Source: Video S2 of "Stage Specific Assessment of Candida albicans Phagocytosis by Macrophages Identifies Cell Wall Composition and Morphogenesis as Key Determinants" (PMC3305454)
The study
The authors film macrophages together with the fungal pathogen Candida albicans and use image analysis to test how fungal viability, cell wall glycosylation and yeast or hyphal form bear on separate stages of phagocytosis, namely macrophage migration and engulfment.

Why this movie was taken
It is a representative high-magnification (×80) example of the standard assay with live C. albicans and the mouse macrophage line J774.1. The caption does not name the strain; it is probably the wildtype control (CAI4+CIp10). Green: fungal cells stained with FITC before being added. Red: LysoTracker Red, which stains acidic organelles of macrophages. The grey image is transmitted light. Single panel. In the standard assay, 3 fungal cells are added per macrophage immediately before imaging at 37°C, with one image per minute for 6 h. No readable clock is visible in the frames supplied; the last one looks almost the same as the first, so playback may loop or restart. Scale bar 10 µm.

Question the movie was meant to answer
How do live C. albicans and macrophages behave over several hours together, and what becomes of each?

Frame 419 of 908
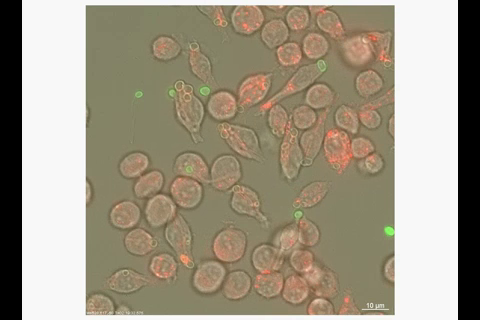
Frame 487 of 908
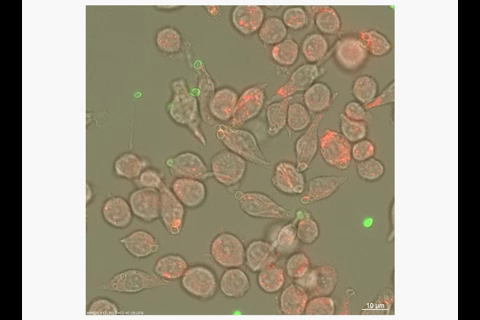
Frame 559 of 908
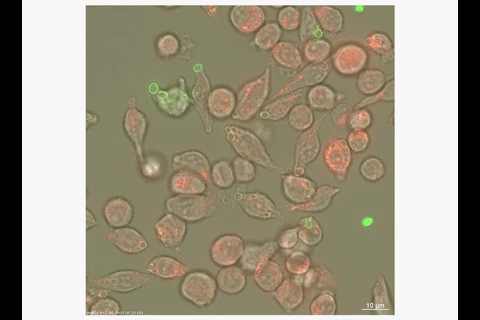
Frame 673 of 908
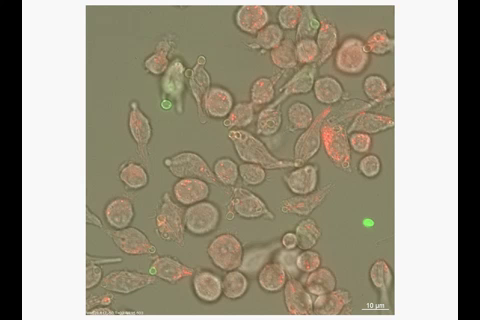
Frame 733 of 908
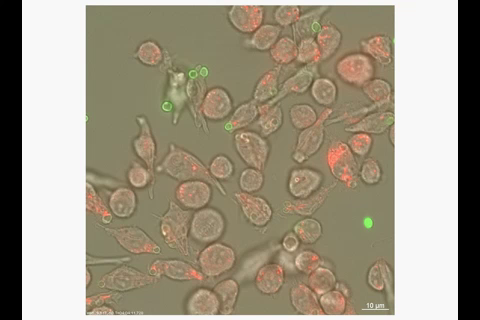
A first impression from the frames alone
Diffuse FITC-channel signal fills the failing cell while some of its yeast rings are still pale. Seen: at frame 544 the collapsing body carries diffuse FITC-channel signal, while the yeast rings bulging from its edge remain pale. By 559 those rings are FITC-bright and LysoTracker is almost gone. Inference: if the haze came only from opening of these same phagosomes, the rings should have brightened with it. The order suggests that another compartment failed first, that shed label crossed into neutral cytoplasm while phagosomes stayed acidic, or that dying-cell autofluorescence appears in this channel. It could expose a stepwise failure in which cytoplasm changes before the last phagosomes neutralise.

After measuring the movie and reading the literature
Dying macrophage glows before its fungi fully brighten
In one macrophage full of Candida, a faint green glow fills the body about eight minutes before the older swallowed fungi light up fully, but those fungi had already begun to change when the glow strengthened, and two other macrophages whose fungi lit up showed no glow, so the cause is untested.

The tests that would settle the cause (unstained fungi, pH-insensitive label, death dye, focal stack) are absent, and the effect is seen in 1 of 3 macrophages measured through ring brightening. What follows is a verified order in one cell, with its mechanism untested.

Macrophages acidify the compartments holding swallowed yeast. FITC dims in acid (established knowledge), so old captured yeasts look pale and LysoTracker-tinted. In the first-fed macrophage of Video S2, does the body turn green before those yeasts recover?

It does. I unmixed green and red and followed each object by hand. Green in a body patch clear of yeast is about 0 at frame 511, about 5 by 525-535 and 11-14 through 541-553, while control macrophages stay near zero. The two old rings reach full brightness only between 553 and 555, about one acquisition: ring 1 goes from 9.5 to 30. By frame count the lag is about eight minutes.

The contrast is less sharp than first described. By 535 the rings had gained a fifth of their final green, and by 553 had lost over half the LysoTracker signal they would lose. Haze averaged over the whole body steps up at 535 with them. Both signals rise in two steps, in different proportion. The first step is only modestly above noise, since a similar blip occurs at 513.

Two bright, late-arriving yeasts sit in or on this cell. The right one dims from 29 to 13 during the haze plateau, which suits leakage of its label. Several results cut against that: whole-cell green rises 36% at the 531-535 step; the left yeast dims and then re-brightens, as if moving through focus; and the adjacent macrophage carried a bright yeast with no body green. Defocus in a rounding cell therefore remains a serious rival, although green 8-12 pixels out far exceeds an in-focus halo.

Generic death autofluorescence is less likely. A neighbour whose two rings jumped by 729, and a central macrophage collapsing around 800-857, show no comparable body green, but they may have failed differently. The haze lasts long after collapse, so any label is probably bound.

No other movie tests the order. The source paper's searched text and viewed Figures 1, 3, 6 and 7 do not report it. Closest is Westman 2018, where hyphal growth causes transient then permanent leakage, phagosome by phagosome (PMC6134096). What is left is a single-cell hint that body label may precede full phagosome collapse.

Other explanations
(a) Optical: defocused or overlying bright late yeasts in a rounding, thicker cell, with blocky chroma compression (about 30%). For: rounding at 535-537; left yeast dims and returns; haze patch rises most at 537-541; total green drifts flat or down after 535. Against: haze of 4-5 precedes rounding; G 9-13 at 8-12 px versus about 1 for in-focus yeasts. No defocused-yeast profile was measured, so this is not excluded.
(b) One two-step failure affecting old phagosomes and cytoplasm together (about 15%). For: rings and whole-body haze rise together at 535 and 555, which partly meets the first reader's own refutation test. Against: the patch is at 4-5 before 535 with rings unchanged, and haze makes half its rise while rings make a fifth.
(c) Dying-cell autofluorescence or uptake of stray dye (about 15%). For: haze lasts in the collapsed body and rises again at 555. Against: neighbour body G -2.2 to 3.5 (705-759) while rings go from about 5 to 24; central body 0.4 to 1.6 (813-857). Only two comparison cells, possibly with another mode of death.
(d) Colour change from red loss alone: rejected as sole cause; unmixed green rises, and the neighbour lost red without body green.

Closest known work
Nearest: PMC6134096 (opened in passages; Westman 2018). Same fungus, RAW macrophages, FITC-concanavalin A on yeast: growing hyphae cause brief pH flashes, then lasting alkalinisation and loss of sulforhodamine B from phagosomes, phagosome by phagosome; macrophages mostly stay PI-negative. Same: partial then permanent neutralisation, and escape of contents. Left as new: one cell in which body green precedes full neutralisation of its older phagosomes; not reported in the passages read.
PMC4324242 (opened in passages): later study with closely matching J774.1, FITC and LysoTracker methods; LysoTracker around hyphae and macrophage rupture, no haze order in passages read.
PMC7713255 (opened in passages): commentary linking phagosome rupture to host death and lysosome insertion.
PMC4363425 (opened in passages): LysoTracker timing; nothing on haze in passages read.
PMC10581180 and PMC6199499: abstracts seen only.

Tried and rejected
Rejected or weakened: colour change from LysoTracker loss alone; field-wide brightness change (controls flat); in-focus halo; generic dying-cell autofluorescence (two negative cells). My earlier redistribution argument is narrowed: total green is not flat at the 531-535 onset, and the left yeast re-brightens. The picture of rings unchanged until 559 is corrected: they shift at 535-541 and jump at 555. A possible haze cell at lower right (627-661) holds a dimming bright yeast and moves, so was not measured. An early live cell with fresh yeasts was viewed, not measured. Positive control: the dead target body reads 15-19 at 579-603; its later 631 value (34.7) falls on a yeast and is not used. S1 could not be resolved.

